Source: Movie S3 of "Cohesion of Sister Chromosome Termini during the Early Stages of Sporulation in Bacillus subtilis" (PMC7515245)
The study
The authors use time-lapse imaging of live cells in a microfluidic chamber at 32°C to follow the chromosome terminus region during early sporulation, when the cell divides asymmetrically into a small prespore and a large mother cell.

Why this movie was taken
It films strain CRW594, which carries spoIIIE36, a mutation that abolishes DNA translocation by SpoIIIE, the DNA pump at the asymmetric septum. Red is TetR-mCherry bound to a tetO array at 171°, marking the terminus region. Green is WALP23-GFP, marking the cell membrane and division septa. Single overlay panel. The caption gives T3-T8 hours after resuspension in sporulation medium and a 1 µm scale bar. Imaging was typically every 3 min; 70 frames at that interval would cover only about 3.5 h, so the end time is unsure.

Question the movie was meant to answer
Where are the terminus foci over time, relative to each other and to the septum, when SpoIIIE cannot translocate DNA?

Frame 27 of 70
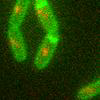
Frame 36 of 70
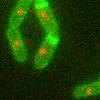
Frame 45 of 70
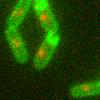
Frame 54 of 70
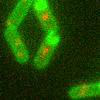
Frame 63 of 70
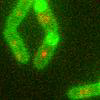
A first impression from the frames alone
Sister termini stay close in septated mother cells but part lastingly in the neighbour with no polar septum. Seen: after its band forms, the lower bent-chain cell briefly shows two TetR-mCherry foci (19-20), then mostly one strong focus near mid-cell. The upper bent-chain cell repeatedly spreads and regroups. In the straighter chain's lower cell, two weaker foci lie one to one and a half cell widths apart from 52 to 70. All these cells carry the pump mutation. Inference: commitment to sporulation may keep the termini near each other, through a chromosome anchored in the septum, an unresolved terminus link, or simply arrested growth. A block on SpoIIIE alone does not explain the difference between neighbours. Focus number alone cannot prove that both sisters are present.

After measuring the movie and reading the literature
One growing neighbour parts its chromosome ends
In bacteria lacking a working DNA pump, two spore-forming cells kept their chromosome ends close together, while one neighbour that was still growing pulled its two ends apart for good and then seemed to begin an ordinary division in its middle.

What cannot be tested comes first. No cell here carries a fate reporter, septation was not blocked, and the second pump, SftA, was not removed. Cause and mechanism are therefore inference.

The movie films Bacillus subtilis whose SpoIIIE pump cannot move DNA. Lasting parting of the chromosome termini occurred in one of three unseptated cells, two of them cropped, and in neither of two septated cells.

The case itself is firm. In the lower left cell, the label is mostly one spot until frame 51, then two in all 19 remaining frames, a median 13.9 to 15.5 pixels apart, about one micrometre. The two spots carry near-equal light that together about matches the earlier spot. I infer two termini that already lay together. The lower bent cell keeps a spot at least as bright and is never nine pixels wide. The upper bent cell parts to 16 pixels before its septum, and to 10-11 soon after, but never to nine after frame 29.

The first reader did not list a green band across the middle of the parting cell. It is clear in frames 64-70 (contrast 1.15), spans the whole width, and is not red bleed-through. Earlier it is uncertain: the same cell reached 1.07 in frames 22-28, so 57-63 is marginal and the order of split and band is weak. One focus sits on the band's edge. The cell also grew from 29 to 36 pixels. The best reading is ordinary medial division by a cell that did not enter sporulation.

Results against a wider claim: the lower-right cell grew without a visible septum and was wide in 0 of 70 frames. The upper left cell was wide in only 3 of 19 late frames. Being unseptated is thus not enough. These cells also show that a septum is not required for closeness, which weakens septal anchoring, as does the compact focus of the lower bent cell before its band. Growth arrest cannot be separated from cell fate.

Much of this is expected. The paper reports close termini in 10 of 10 spoIIIE36 cells and says that cells unable to sporulate separate chromosomes and divide at midcell. Fig S6, the only figure of this strain, shows just the lower bent cell; Figs S2 and 6 add wild-type cells and models. Growing cells with two termini are documented (PMC7547420).

What is left is one unplotted cell hinting that, outside sporulation, parting does not need SpoIIIE pumping. Four other movies gave no clean second case. Many spoIIIE36 cells with a fate reporter, with and without sftA, would decide it.

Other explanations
1. Polar septum anchors or pulls the termini. For: the upper bent cell's last wide gap is at frame 26, soon after its band. Against: the lower bent cell was compact before its band (one two-maximum frame in 14), and the unseptated lower-right cell was never wide, so a septum is not needed for closeness. About 15%, n of 2 septated cells; untested by blocking septation.
2. Growth arrest leaves less room. For: the neighbour grew, the septated cells did not. Against: it split at 35 px, the length of cells that did not split; the lower-right cell grew without parting. About 15%, overlaps with cell fate.
3. Chance: termini move and one of five cells happened to part. For: 1 of 3 unseptated cells; the upper bent cell reached 16 px briefly. Against: 19 of 19 frames in a row. About 10%.
4. Septated cells hold one terminus. Against: their focus matches or exceeds the neighbour's unsplit focus; the upper cell shows two. Array and display brightness between cells is not calibrated. About 5%.
5. Noise, focus or bleaching. Against: 19 of 19 frames, halves near equal, neighbours steady. Under 2%. The percentages overlap.

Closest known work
Nearest: PMC7515245 (source, opened). Same: close termini in septated spoIIIE36 cells, and the contrast with separation and midcell septation in cells that cannot sporulate. Left as new: one unseptated spoIIIE36 cell that parts its termini.
PMC7547420 (opened): growing cells mostly diploid, mean 1.49-1.89 terminus foci; snapshots, no sporulation, no spoIIIE36.
PMC7300352 (opened for terminus passages only): segregation in growing cells, mainly origins.
PMC5104909 (title and opening only): spoIIIE sftA double mutants, another question.
Bogush et al. 2007: not found by search, known only through the source paper.

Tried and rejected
A rule that unseptated cells part: fails on count (1 of 3). Foci lying either side of a band: withdrawn, since the proximal focus sits on the band's edge. Medial band in the upper left cell: mid/flank only 0.985-1.03; its high values in a check come from the crop at the frame edge. sm003 lower-right cell: a band with foci near it, but it may be an asymmetric septum. sm002 right neighbour: two distant foci, perhaps two cells.

